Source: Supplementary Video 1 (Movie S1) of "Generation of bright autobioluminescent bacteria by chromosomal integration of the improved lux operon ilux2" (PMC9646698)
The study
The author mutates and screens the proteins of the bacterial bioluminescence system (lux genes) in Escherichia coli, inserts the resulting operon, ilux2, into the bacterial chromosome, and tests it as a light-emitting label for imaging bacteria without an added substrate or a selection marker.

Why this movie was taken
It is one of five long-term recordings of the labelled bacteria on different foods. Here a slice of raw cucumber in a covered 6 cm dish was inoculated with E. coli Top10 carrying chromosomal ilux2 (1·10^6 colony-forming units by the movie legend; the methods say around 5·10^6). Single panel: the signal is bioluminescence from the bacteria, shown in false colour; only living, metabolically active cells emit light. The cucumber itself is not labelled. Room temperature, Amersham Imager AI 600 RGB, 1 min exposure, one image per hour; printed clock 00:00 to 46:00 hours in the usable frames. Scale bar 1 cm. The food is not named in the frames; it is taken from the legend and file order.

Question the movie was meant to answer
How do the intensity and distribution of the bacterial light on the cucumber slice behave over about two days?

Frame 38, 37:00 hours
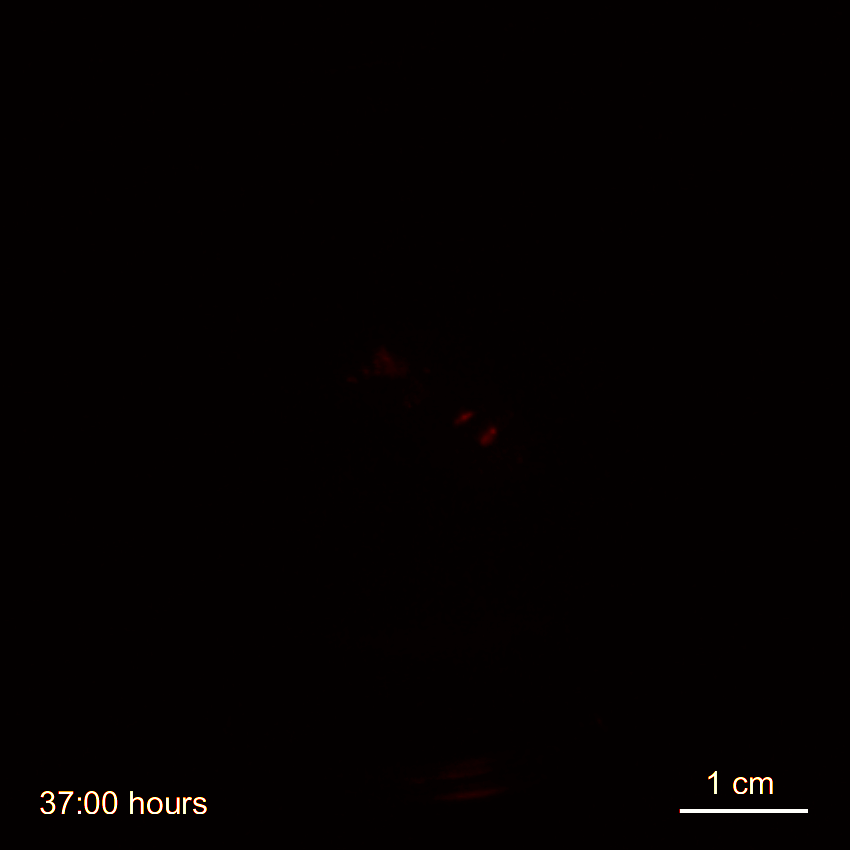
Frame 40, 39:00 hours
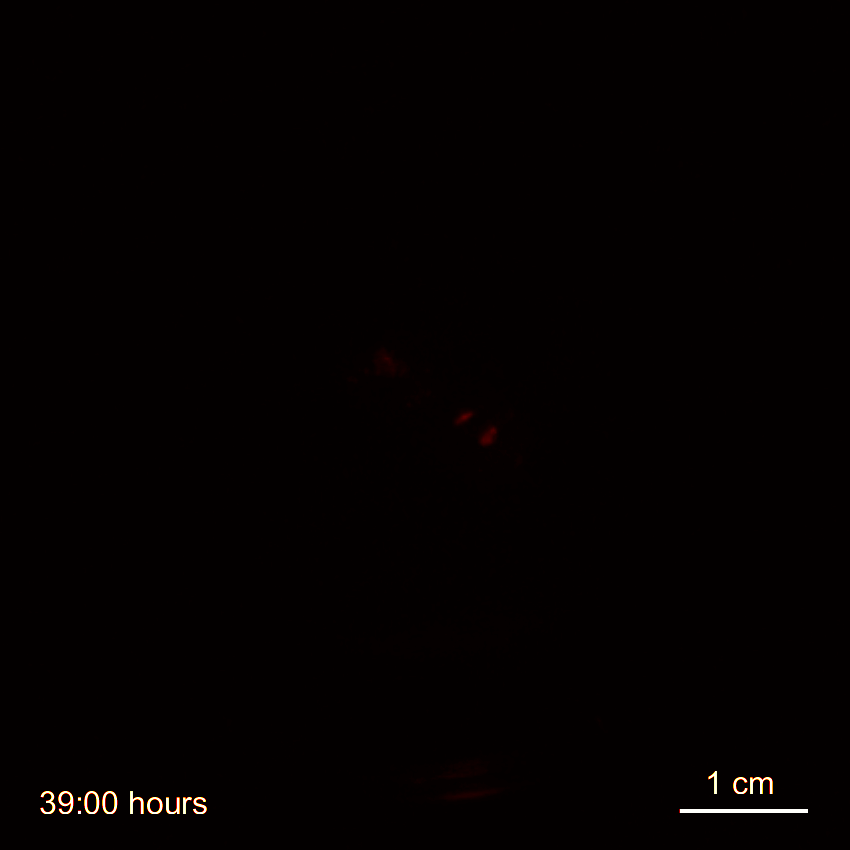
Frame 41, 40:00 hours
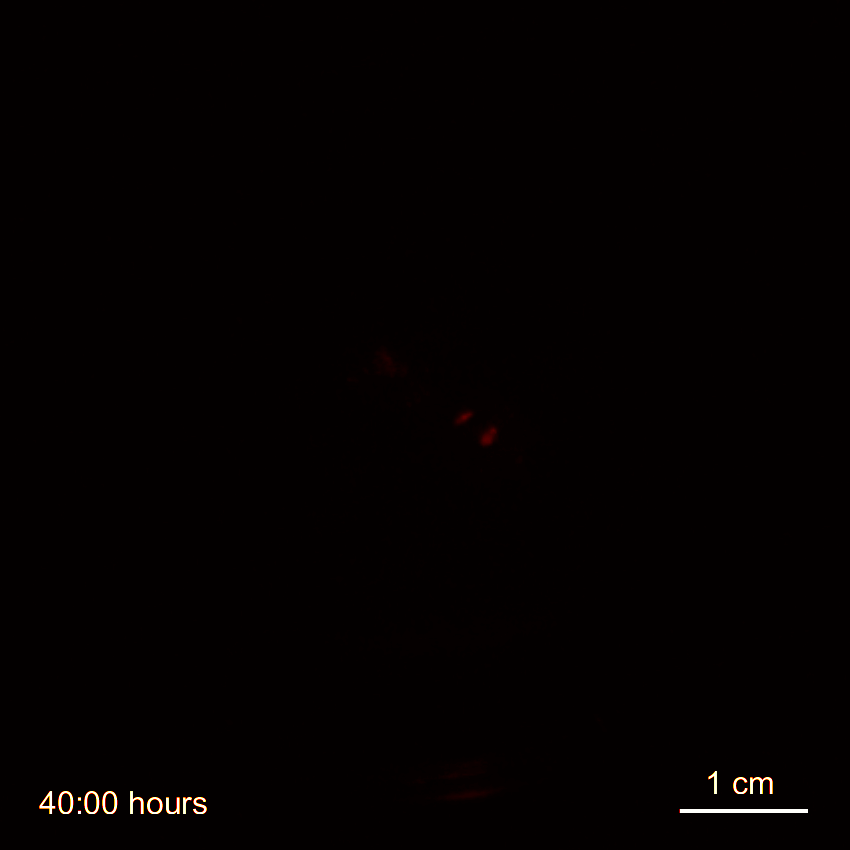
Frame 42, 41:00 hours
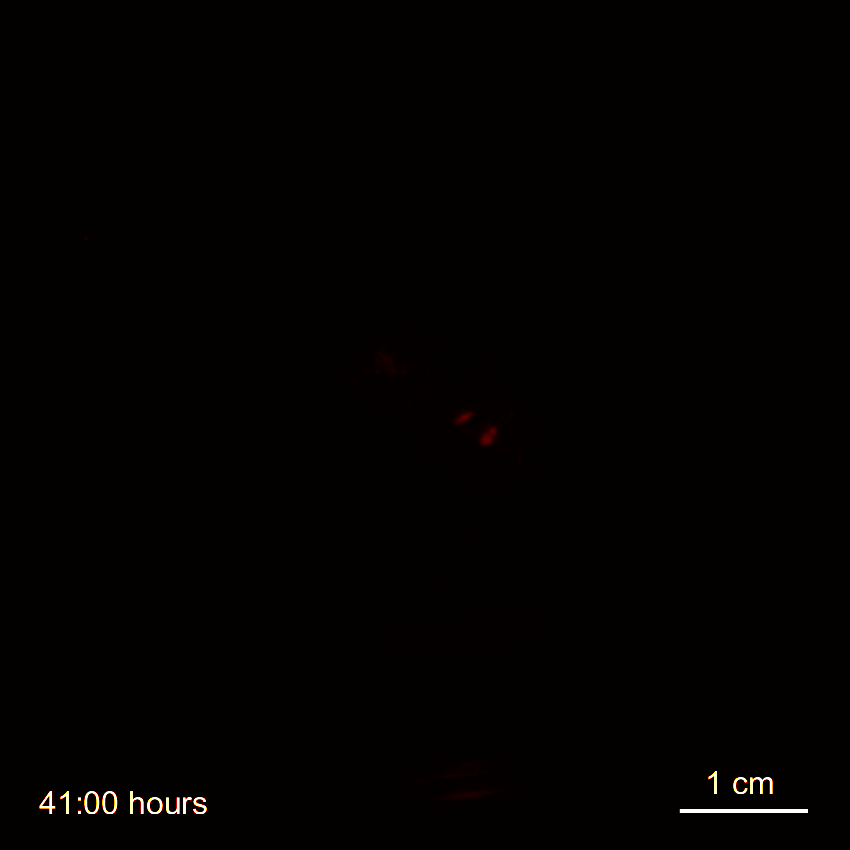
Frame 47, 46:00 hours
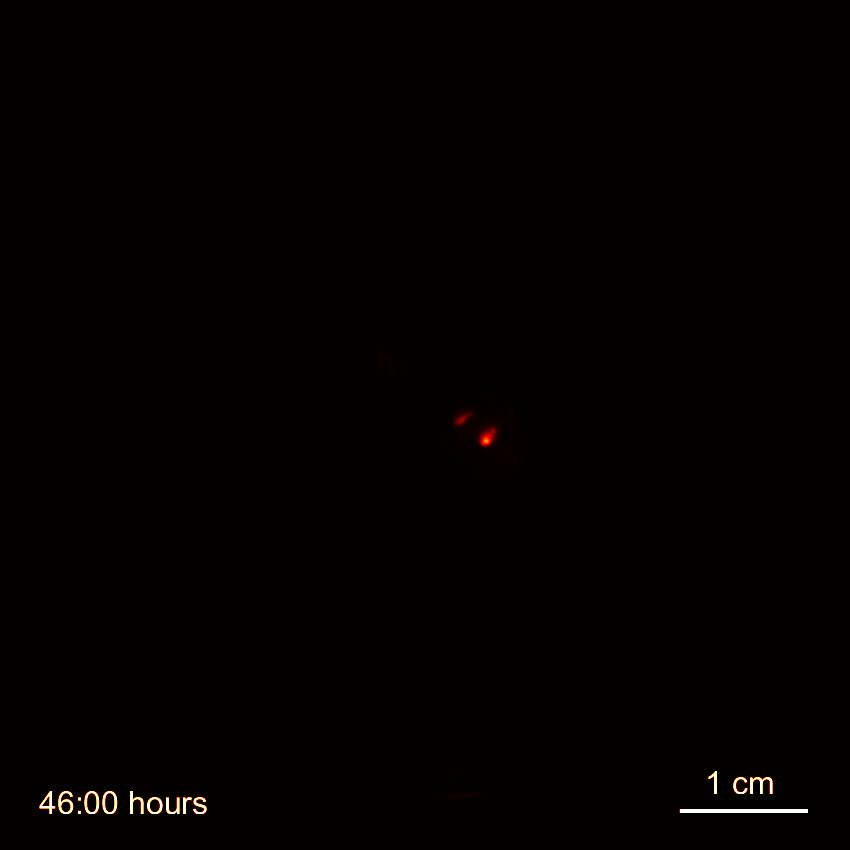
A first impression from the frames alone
A nearly exhausted pocket flares at 43-46 h, and its focus outshines anything the pocket showed before. Frames: after about 30 h of slow decline and a shallow rise, the group climbs steeply from 43:00. By 46:00 a submillimetre focus reaches a higher display level than the pocket showed at its first maximum near 10:00-11:00. The lobe keeps fading, so a camera or temperature change is unlikely. Known: the lux reaction needs fresh FMNH2, O2 and aldehyde, so stored substrate cannot carry it for hours. Inference: a new local resource, regrowth of a subpopulation (possibly mutants adapted to starvation), or restored oxygen. Exceeding its earlier maximum argues against simple recovery to the former state.

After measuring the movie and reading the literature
Fading bacterial pocket on cucumber brightens again late
On one cucumber slice, two small spots of glowing E. coli that had faded for about a day brightened again at 42-48 hours, and one point under a millimetre across became brighter than it had been before, while the rest of the slice stayed dark; the cause was not measured.

The cause of this event cannot be tested from the file: there is one cucumber slice and no measurement of sugar, oxygen, pH or cell number. What can be tested is whether the flare is real, and it is.

By 35 h most light on the slice is gone and two small elongated bodies remain, 2.5 mm apart. Both brighten between 40 and 48 h (2 of 2). The larger gains about six-fold at its lower end; the smaller more than doubles. Background stays constant, the left lobe keeps fading, the slice hardly moves, and the paper states one colour scale for the series. The file runs to 49 h, where the flare has levelled off and begins to fall.

The second half of the first reader's claim is weaker. The focus passes its first maximum, which was at 13 h, by 1.3-1.6 times. This holds for one of the two bodies in peak brightness, and it shrinks to nothing when early and late images are blurred equally (ratio 0.96 at 5 px). The light has mainly become more compact. Totals point both ways: lower late without background correction, 1.14 and 1.4 times higher with a local ring subtracted. Nor is passing an earlier maximum unusual here: the left lobe did so at 18 h. It is therefore no argument against simple reactivation.

Among the other foods, raw potato has compact late flares at 52 sites, none above its earlier peak. Mashed potato has none. Milk has a broad, weak revival and yolk a whole-patch second rise. Revival is thus common, and compact flares occurred only on the two raw plant slices.

A rough overlay on the photograph in Fig. 8a places both bodies on dark profiles in a seed chamber. I infer seeds or seed cavities. The likeliest cause is nutrient release from decaying tissue, which the authors suggest for potato's moving spots and which fits lux bacteria relighting on sugar. Returning oxygen is the main rival. Growth at the fastest rates seen elsewhere nearly explains the slope. A mutant is unnecessary.

The results text does not describe this late flare, and Fig. 8a ends at 24 h. It is a modest new case of a known kind. Replicate slices with sugar, oxygen and colony counts at the seeds would decide the cause.

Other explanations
1. Restored oxygen (cavity opening, liquid film retreating, neighbours ceasing to respire), about 20%. For: light needs O2; fast rise (x1.6 per hour, frames 44-45), two bodies together, later plateau. Against: the neighbour climbs slowly from about frame 36. Not excluded.

2. Regrowth of ordinary cells with no new resource, about 5-10%. The focus's fastest hourly factor (1.6) is close to the fastest whole-dish factors elsewhere (1.39-1.66), so growth alone nearly accounts for the slope. Minus the frame-40 level it is faster (40.6 to 105.7 in an hour), which suggests more light per cell too.

3. pH change or the cucumber's own microbes, about 10%. Untested.

4. Starvation-adapted mutant, about 5%. For: compact focus. Against: two separate bodies rise together and level off within about 4 h; the small excess does not require one.

5. Artefact for the revival itself, under 5%. Settling or sharpening for the excess over the first maximum: quite possible, about 35%, because equal blurring removes it at sigma 5 px.

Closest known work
Nearest, PMC9646698 (source, opened): moving bright spots, mostly on raw potato, nutrient release suggested. Left as new: a timed late revival on cucumber in two neighbouring bodies, one of which slightly passes its first peak.

PMC9496673 (opened): constitutive rrnB P1-luxCDABE E. coli in glucose/xylose mixtures drop abruptly, then reach local or main maxima at about 21-37 h, linked to stringent response and catabolite repression. Same: late light recovery. Differs: no spatial information, defined sugars.

PMC3759012 (opened): P. putida with a growth-linked lux fusion relights by orders of magnitude on added glucose over several days, with moving hot spots along roots. Same: local carbon switches light on. Differs: species, promoter, live roots.

PMC5990789 (opened): bioluminescence patterns of E. coli in microplate wells over 24 h; liquid, no late local revival in the passages read.

Not opened: PMC3306295 (lux-marked E. coli O157 on lettuce), PMC8791185 (Vibrio harveyi in long stationary phase).

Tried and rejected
Per-frame rescaling: rejected (constant background, lobe falling, fixed scale). Hot pixel: rejected (many pixels, gradual). Drift: late shifts under 1 px. Scattered light for the neighbour: rejected (separate spot in the difference map; radial bump at 30 px). First maximum at 10-11 h: it is at 13 h. Large or sharpening-proof excess: not upheld. Passing an earlier maximum is not unique to this flare: on the same slice the left lobe's second maximum at 18 h (340) beat its first (188). Detector: flags 52 potato sites but also off-tissue and bottom-edge streaks (potato 668,184; cucumber y 759-779), discounted as probable reflections. My earlier statement that uniform foods show no revival was too strong; see milk and yolk.

